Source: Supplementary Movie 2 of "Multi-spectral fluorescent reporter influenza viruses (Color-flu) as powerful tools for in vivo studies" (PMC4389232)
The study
The authors make mouse-adapted influenza viruses that carry a fluorescent protein fused to the viral NS1 protein, and use them to study infected cells and host cells in mouse lungs.

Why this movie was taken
It films infected cells and macrophages together; a separate movie shows naive lung. A C57BL/6 mouse was given 10^5 PFU of MA-eGFP-PR8 (H1N1) intranasally. On day 3 PE-anti-CD11b was injected intravenously, and 30 min later the lung was removed and imaged in medium at 37 °C by two-photon microscopy (850 nm). Green: eGFP, made by virus-infected cells (the caption title says Venus, but the virus carries eGFP). Red: CD11b+ macrophages. Single panel. Grey-white dots sit on some red cells and are probably tracking markers; the related figure shows macrophage tracks as coloured lines, and the colour bar is labelled Time. The printed clock runs from 0:00:00 to 1:21:19 over 78 frames, about 63 s apart if evenly spaced. Scale bar 40 µm.

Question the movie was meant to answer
How do infected cells and macrophages look, move and lie relative to each other over time in infected lung tissue?

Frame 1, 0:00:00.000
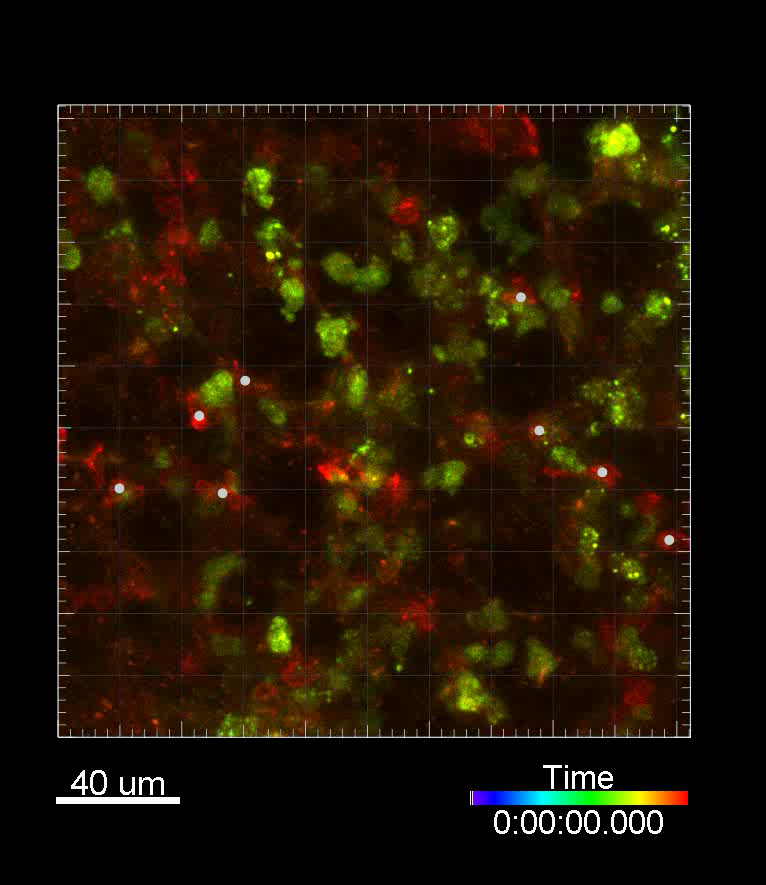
The tissue is the distal lung of a mouse three days into influenza infection, where thin-walled alveoli, lined by epithelium and wrapped in capillaries, normally exchange gas. The virus replicates mainly in epithelial cells and makes NS1, its interferon antagonist, here fused to eGFP, so eGFP reports cells expressing viral genes. Infected epithelium typically releases chemokines that recruit monocytes from blood. PE-anti-CD11b was given intravenously, so it should favour cells the blood can reach. CD11b also marks neutrophils and is low on resting alveolar macrophages, so "macrophage" rests on the authors' identification. The movie asks whether these cells patrol, stay put or engage infected cells; with the lung excised, blood flow cannot carry them.

Infection is already widespread: dozens of eGFP-positive cells, many about 10 µm across, lie singly or in small clusters among dark areas that are probably largely airspace. Their uneven brightness suggests different NS1 levels or depths. Some look lobed or speckled, perhaps from damage, although granule autofluorescence could also give bright specks. CD11b-positive cells are scattered between them, some irregular, and one marked cell abuts an infected cell. A central cluster overlaps eGFP signal, which could mean contact, uptake, infection or stacking in depth; one frame cannot decide, nor show movement.

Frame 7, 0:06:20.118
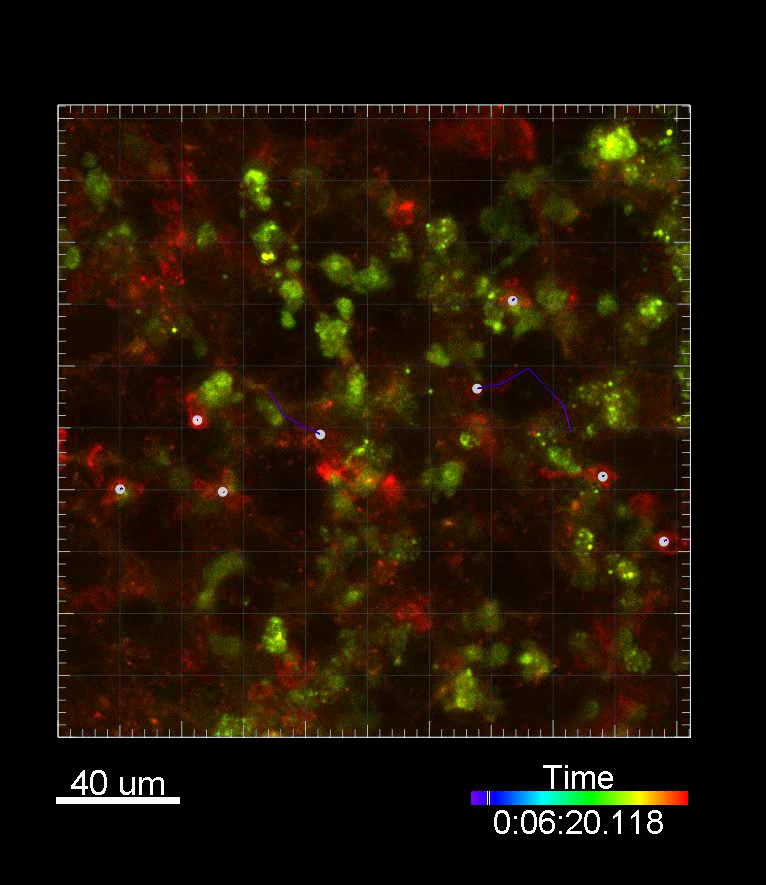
The CD11b-positive cells split into two behaviours: most hold position while two crawl. Six marked cells stay essentially where they began, their small shifts similar to those of nearby infected cells, so mostly tissue drift. One motile cell travels about 30 µm toward the central CD11b-rich cluster, slowing for about a minute at the edge of a dim infected cell before moving on. The other turns sharply and follows a curved path of roughly 55 µm around and across a dark region, averaging 8–9 µm/min. A faint CD11b-positive body accompanies much of each track, so the crawling is probably real, although the label is too weak to trust every step. With no circulation, this probably reflects actin-driven crawling along alveolar walls or capillaries, and the speed would suit a monocyte or neutrophil. The stationary cells may be adhering, engaged with infected neighbours or resident.

Infected cells largely keep their places. A rounded eGFP-positive lobe appears beside one cluster within about a minute and persists, too fast for new NS1-eGFP synthesis; blebbing, cell movement or a depth shift could explain it. No uptake is evident.

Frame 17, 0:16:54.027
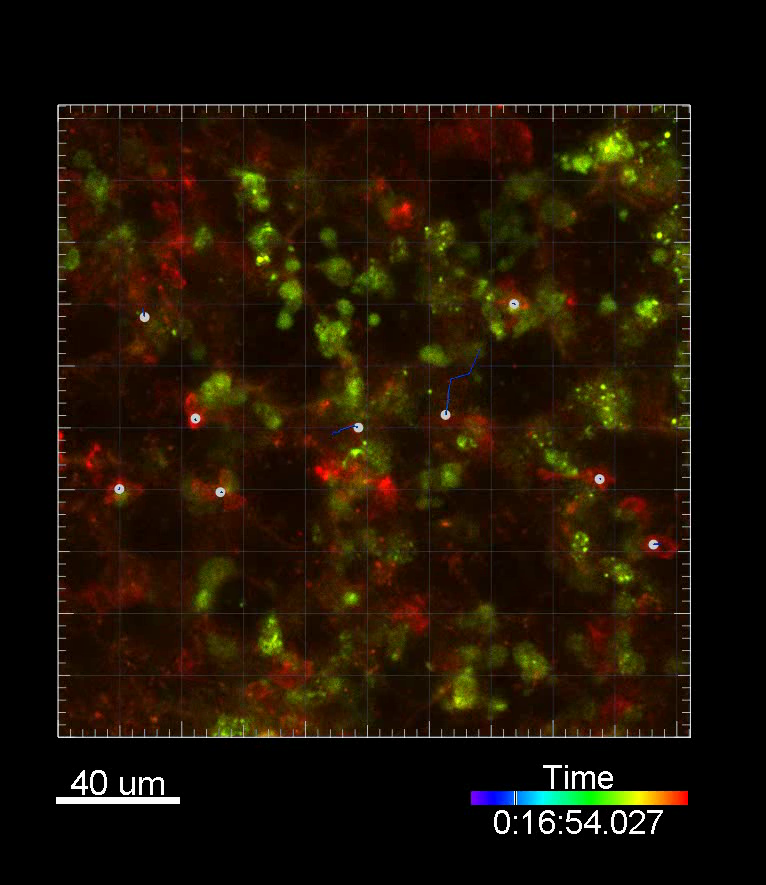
Infected cells now shed or extend eGFP-positive material while the two motile CD11b-positive cells search haltingly. The lobe beside the largest infected cluster puts out a small side protrusion from about 0:11, and at 0:13 a separate round body about 4 µm across lies some 6 µm away, where it stays. The brightest infected cell likewise extends a lobe from about 0:10, which grows to about 8 µm and pulls partly clear of its source by 0:17. Budding of this kind would suit blebbing, fragmentation of a dying cell or exit of a separate cell. The gradual extension while the parent stays in view argues against a depth shift alone.

One crawler creeps only about 4 µm over five minutes, then speeds up and skirts the central cluster without visibly joining it. The other approaches an infected pair, doubles back within a few minutes and crosses toward another CD11b-rich patch, averaging roughly 4 µm/min, under half its earlier rate. Such pause-and-turn movement suits a leukocyte sampling surfaces. However, a faint CD11b-positive body lingers near the turn while the marker moves on, so part of this track may be a linking error.

Five of the original six stationary cells hold position, consistent with adhesion or engagement; the sixth shifts about 3 µm. A newly marked cell need not be a new arrival. No engulfment is evident.

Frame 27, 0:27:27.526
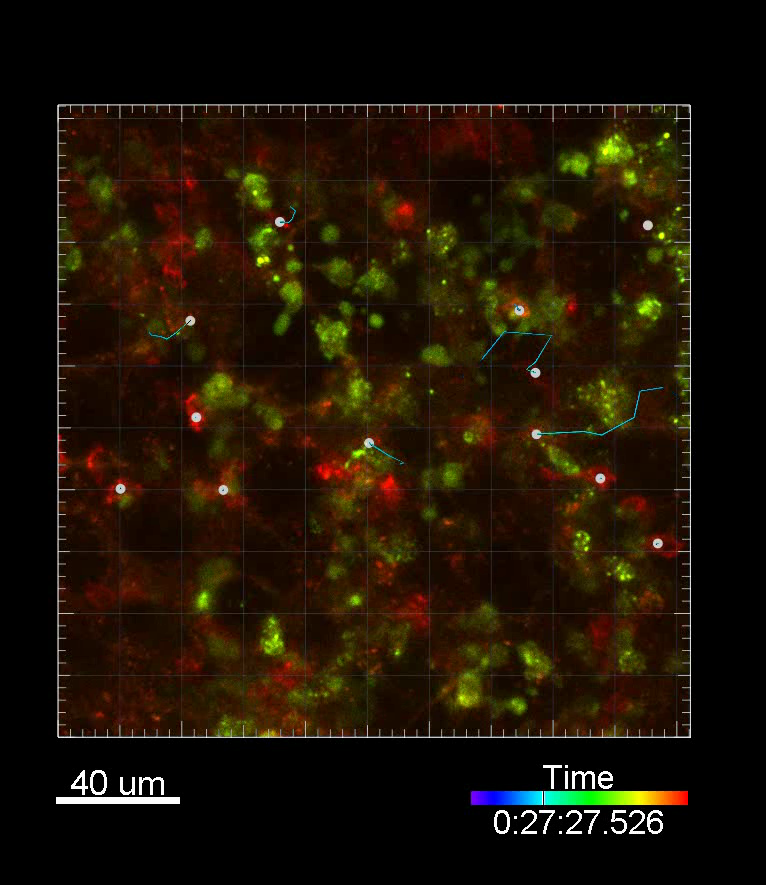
More CD11b-positive cells are now crawling, and they pass close to infected cells without a long stop. A new cell enters at the field edge and skirts a speckled infected cell, covering roughly 55 µm in just over six minutes. A labelled body visibly accompanies its marker for much of the way, so crawling near 9 µm/min looks real. A monocyte or neutrophil is plausible. Another clearly labelled cell appears after 0:23 beside a chain of infected cells and creeps into the gap between two of them at only about 2–3 µm/min.

The fainter motile cell reverses almost along its earlier path, passes below the infected cluster holding a stationary CD11b-positive cell, then turns away and slows. Retracing suggests guidance by a septum or capillary, though linking errors remain possible. The central cell crosses the CD11b-rich cluster's edge, pauses about two minutes and returns near its start, probably local searching. The previously slow marker to the left of the infected chain also speeds up, but no distinct labelled body follows it, so that motion is uncertain.

Six cells still hold position, so sustained adhesion and scanning coexist. Infected cells largely stay put, with no clear uptake; nearby passage could still be at another depth.

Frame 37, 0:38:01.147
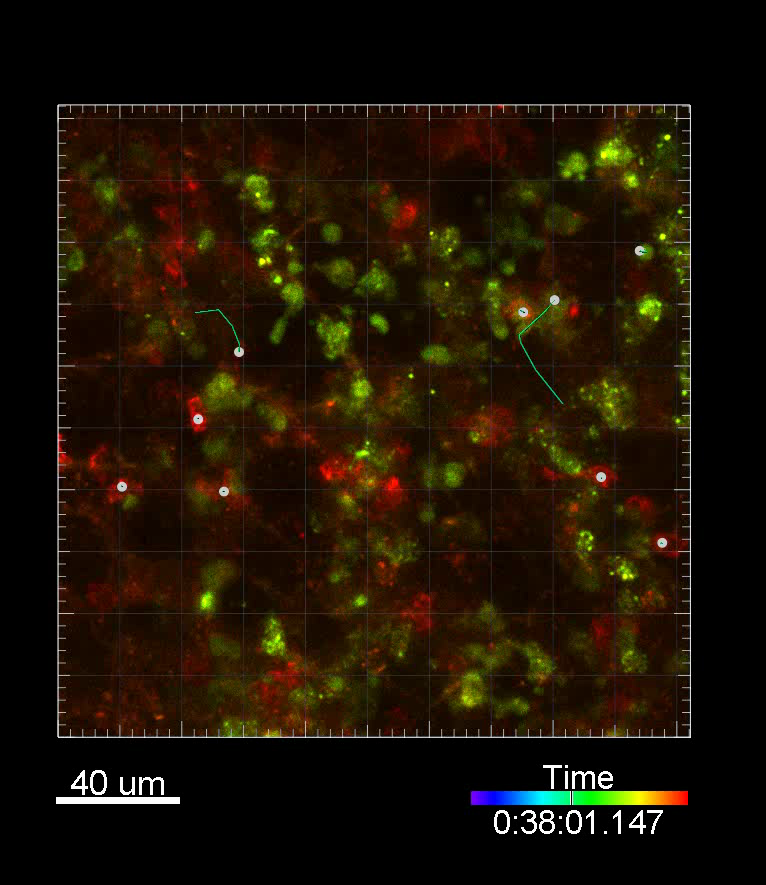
The crawling CD11b-positive cells keep arriving and leaving while the adherent ones stay, so contact with infected epithelium looks mostly transient. The clearest encounter lasts only a couple of minutes: the labelled cell between two infected cells speeds up to about 8 µm/min, crosses the edge of one of them and moves off on its far side, and its track ends by about 0:32. The faint motile cell dithers in short zigzags for about five minutes, then runs roughly 25 µm back to the infected cluster it passed earlier. An elongated, weakly labelled body trails its marker, so this run is probably real. It pauses at the edge for about a minute, then crosses the cluster near its stationary CD11b-positive cell. A repeat visit could reflect local chemokine or a shared tissue track; true contact is unproven.

Another marker sits almost still, then advances about 25 µm and slows short of an infected cell, but no clear labelled body accompanies it. Four other moving tracks end; those cells probably leave the imaged depth or fade from detection, which says nothing about death. One newly marked, nearly still object coincides with a small eGFP-positive body, but without clear CD11b signal this does not show uptake.

All six adherent cells hold. The small round eGFP-positive body beside the largest infected cluster lengthens from about 6 to 7 µm in three minutes, as a deforming cell or fragment would. A lobe below the revisited cluster becomes distinct within about two minutes and persists, again suggesting blebbing or a depth shift.

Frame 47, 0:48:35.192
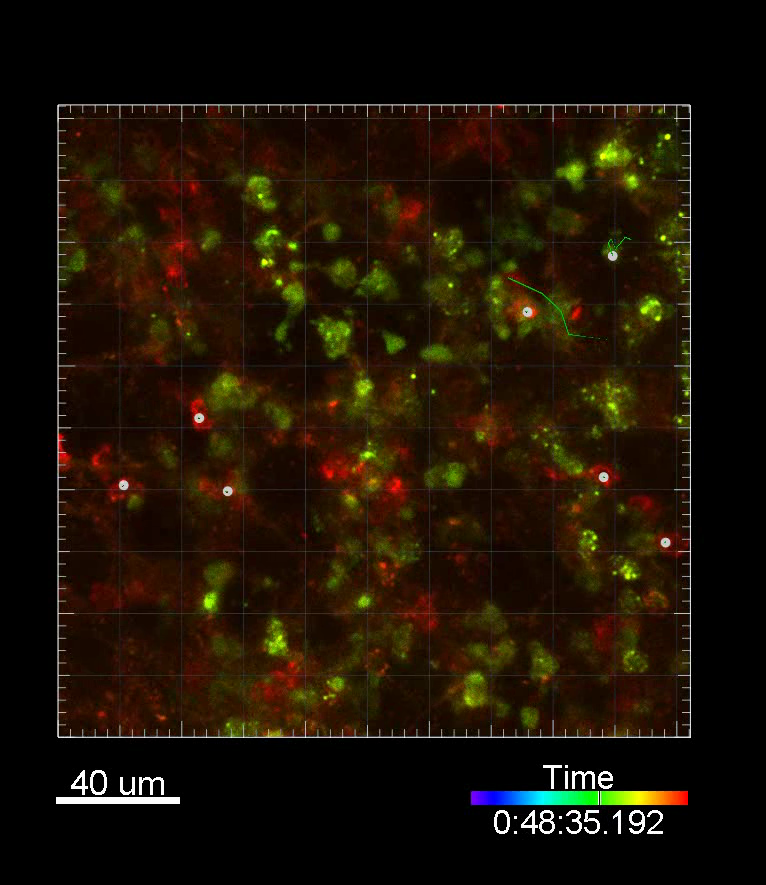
The faint motile CD11b-positive cell keeps working around the same infected cluster, which makes local retention there more likely. It leaves for about five minutes, slowing partway, then turns back with one fast step of about 15 µm and recrosses the cluster's edge at roughly 7–12 µm/min, close to its adherent CD11b-positive cell. Chemokine or a shared septum could explain the return, but neither is visible. Its track then ends, as another had by about 0:39, probably through movement out of depth or loss of detection. All six adherent cells hold.

Some eGFP-positive bodies also move, so infected cells are not all fixed. The small marked body creeps about 10 µm along a bent path with its marker, so that track probably follows eGFP signal. The body beside the largest infected cluster stretches steadily to about 10 µm long, then within a minute shortens to a 6 µm wedge centred about 6 µm away. The adjoining cluster stays unchanged, so this looks more like active deformation than refocusing. A detached infected cell or fragment, or a leukocyte that is infected or carries infected-cell material, could do this. A finger-like lobe of another infected cell bends and begins to break at its tip, perhaps fragmenting.

Elsewhere, a small eGFP-positive core approaches the middle of a CD11b-positive patch, the distance falling from about 6 to 3 µm. Uptake, infection of that leukocyte and overlap in depth all remain possible.

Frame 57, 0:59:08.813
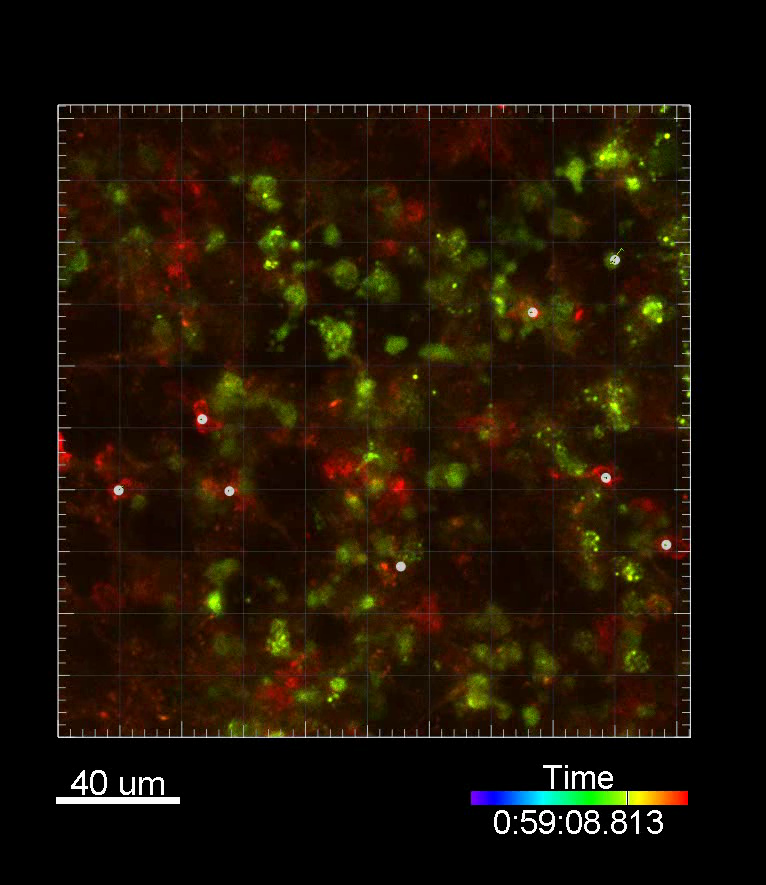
The lung now shows mostly adhesion: no tracked CD11b-positive cell makes a long crawl in these ten minutes, and only the fading tail of the last run remains beside the infected cluster at first. Other crawlers may have left the imaged depth or be too dim to track. All six adherent cells hold; one marker jumps about 2 µm, but the labelled body beneath it does not move. A newly marked point near weak CD11b and eGFP signal has no track yet.

The closest pairing of infected-cell and leukocyte signal tightens. The small eGFP-positive core, about 3 µm from the middle of a CD11b-positive patch at 0:48, is within about 1 µm by 0:59, with CD11b signal on most sides. The core has moved more than the patch. This is what uptake or an infected leukocyte would look like, but two cells stacked in depth would look the same.

Infected cells also come apart or change shape. The finger-like lobe shrinks and its tip breaks into several small pieces, suggesting fragmentation of a damaged or dying cell. The small marked eGFP-positive body moves about 8 µm in two minutes, pauses, turns back past its start, then slows almost to a stop near where it began, as a tethered fragment or a locally searching leukocyte carrying eGFP might. The wedge-shaped eGFP-positive cell rounds up in the last minute or two, perhaps by retracting, although slight refocusing could contribute.

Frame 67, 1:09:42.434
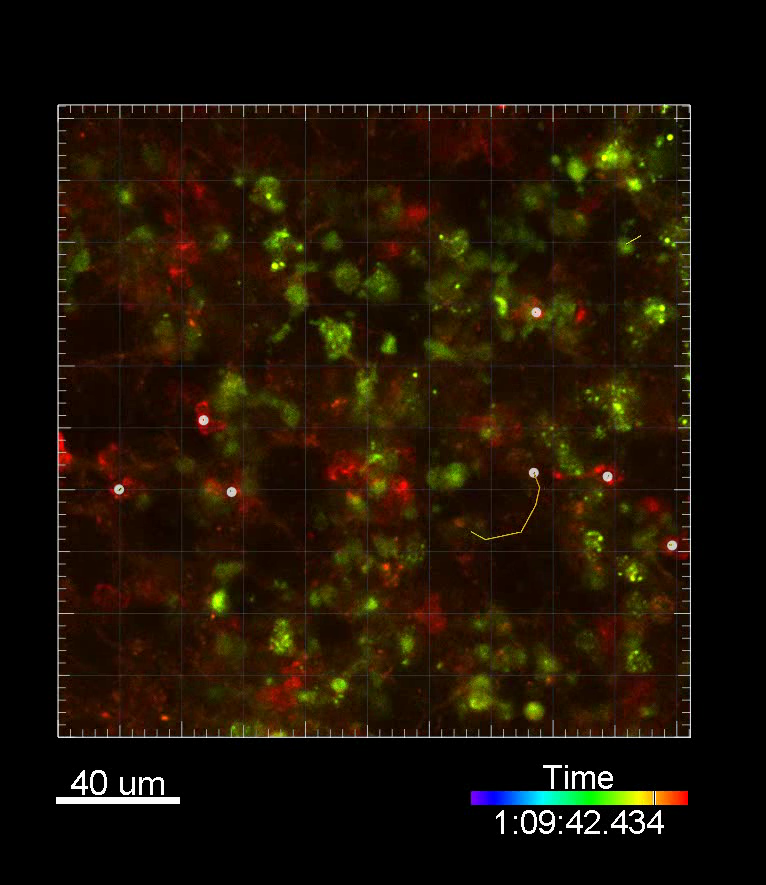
Crawling may resume, so the earlier lull did not necessarily mean the leukocytes had settled. The newly marked point near weak CD11b signal leaves the infected cluster at about 7 µm/min, turns, then crosses a dark region. It follows a bent path of about 65 µm, with its fastest steps near 11 µm/min, then slows to about 5 µm/min within roughly 8 µm of the process of an adherent CD11b-positive cell beside a speckled infected cell. A leukocyte following a curved septum or capillary is plausible, but no clear labelled body accompanies the marker, so a linking error remains possible, and no contact is shown.

All six adherent cells hold, consistent with sustained adhesion. The small eGFP-positive body moves about 6 µm in two minutes, then lingers there. Its marker jumps off it to a weak CD11b-positive patch at about 1:05 and the track ends, so the body itself need not be a leukocyte. The eGFP-positive cell that had rounded up is wedge-shaped again within two minutes and stays compact, about 6 µm long, which favours reversible shape change or refocusing over lost adhesion.

The eGFP-positive core stays within about 1 µm of the middle of its CD11b-positive patch for the whole interval. Lasting overlap makes a chance crossing unlikely, but uptake, infection and two cells stacked in depth remain unseparated.

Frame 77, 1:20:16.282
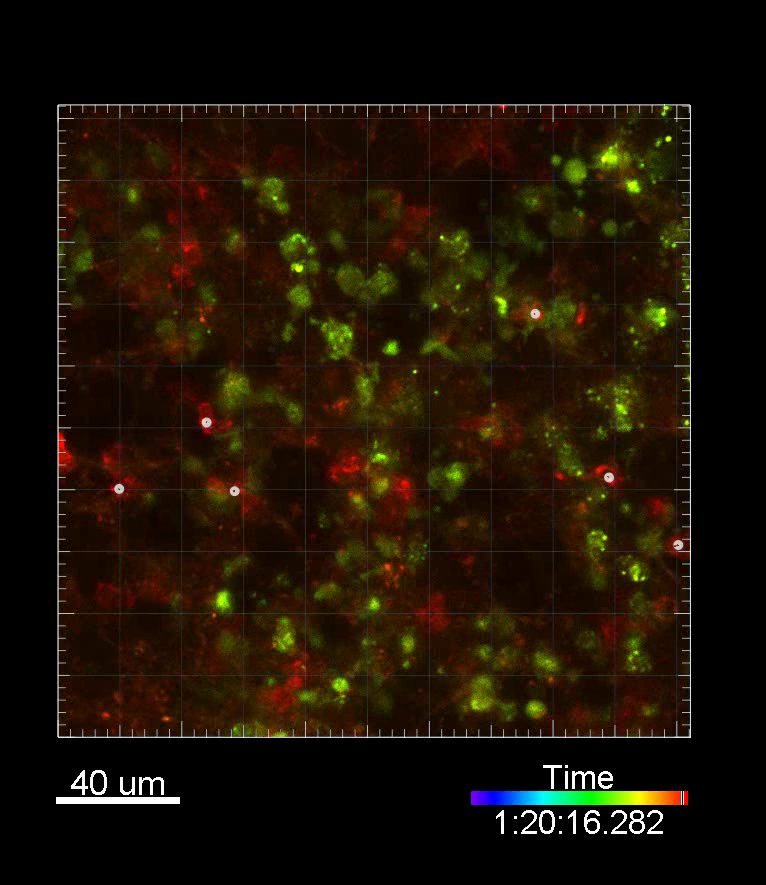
The infected lung now looks largely adhesive: all six adherent CD11b-positive cells lie within about 2 µm of their positions ten minutes earlier. This steadiness suits firm adhesion or residence, but does not prove engagement with infected neighbours. The last tracked crawler takes one step of about 4–5 µm, bearing away from the nearby adherent cell's process, before its track ends within about two minutes. Its slowing therefore did not lead to visible contact; it probably left the imaged depth or became too dim to follow.

The liveliest object is the small round eGFP-positive body, about 5 µm across and no longer marked. It covers about 15 µm in three steps between 1:09 and 1:13, near 5 µm/min, then stays still. Nearby eGFP-positive cells keep their places, so this is its own movement. An infected or eGFP-carrying leukocyte could crawl at that speed; a detached fragment drifting in the airspace is also possible.

Between about 1:13 and 1:15, several infected cells in the upper left shift roughly 2–5 µm toward the right, and two rounded eGFP-positive cells come to abut or overlap. A speckled cell now looks ring-like, its granules regrouped beside it. Weak CD11b-positive patches change there too, while the rest of the tissue hardly moves, so a local tissue or depth shift is likelier than coordinated crawling, fusion or uptake. eGFP-positive cells persist, with no clear clearance.

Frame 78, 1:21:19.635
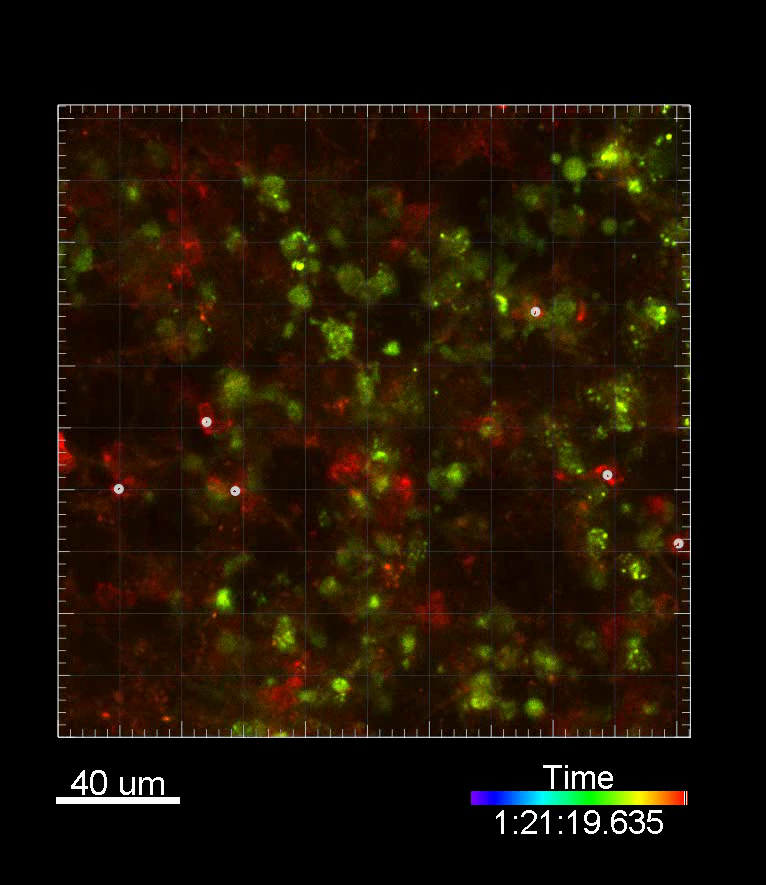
The adherent CD11b-positive cells hold to the end: over this last minute all six move by about 1 µm or less. Those on the right shift slightly in the same direction as nearby infected cells, so this is tissue drift rather than crawling, and no tracked crawler remains.

The clearest change is in an elongated eGFP-positive cell right of centre, which loses its bright, angular end and leaves a dim, curved band. One minute is too short for ordinary turnover of NS1-eGFP. The cell probably moved or tilted partly out of the imaged depth; rupture with leakage is possible but unproven. A bright infected neighbour barely changes, so any depth shift is local.

Nearby, CD11b signal curves more clearly around the small eGFP-positive core, which has lain within about 1 µm of the middle of that patch since about 0:59. A leukocyte wrapping, carrying or itself expressing infected-cell material fits this lasting association better than a passing neighbour, but overlap in depth cannot be excluded in a single view. The movie therefore closes with sustained adhesion and one close, persistent pairing, but without demonstrated engulfment or clearance.

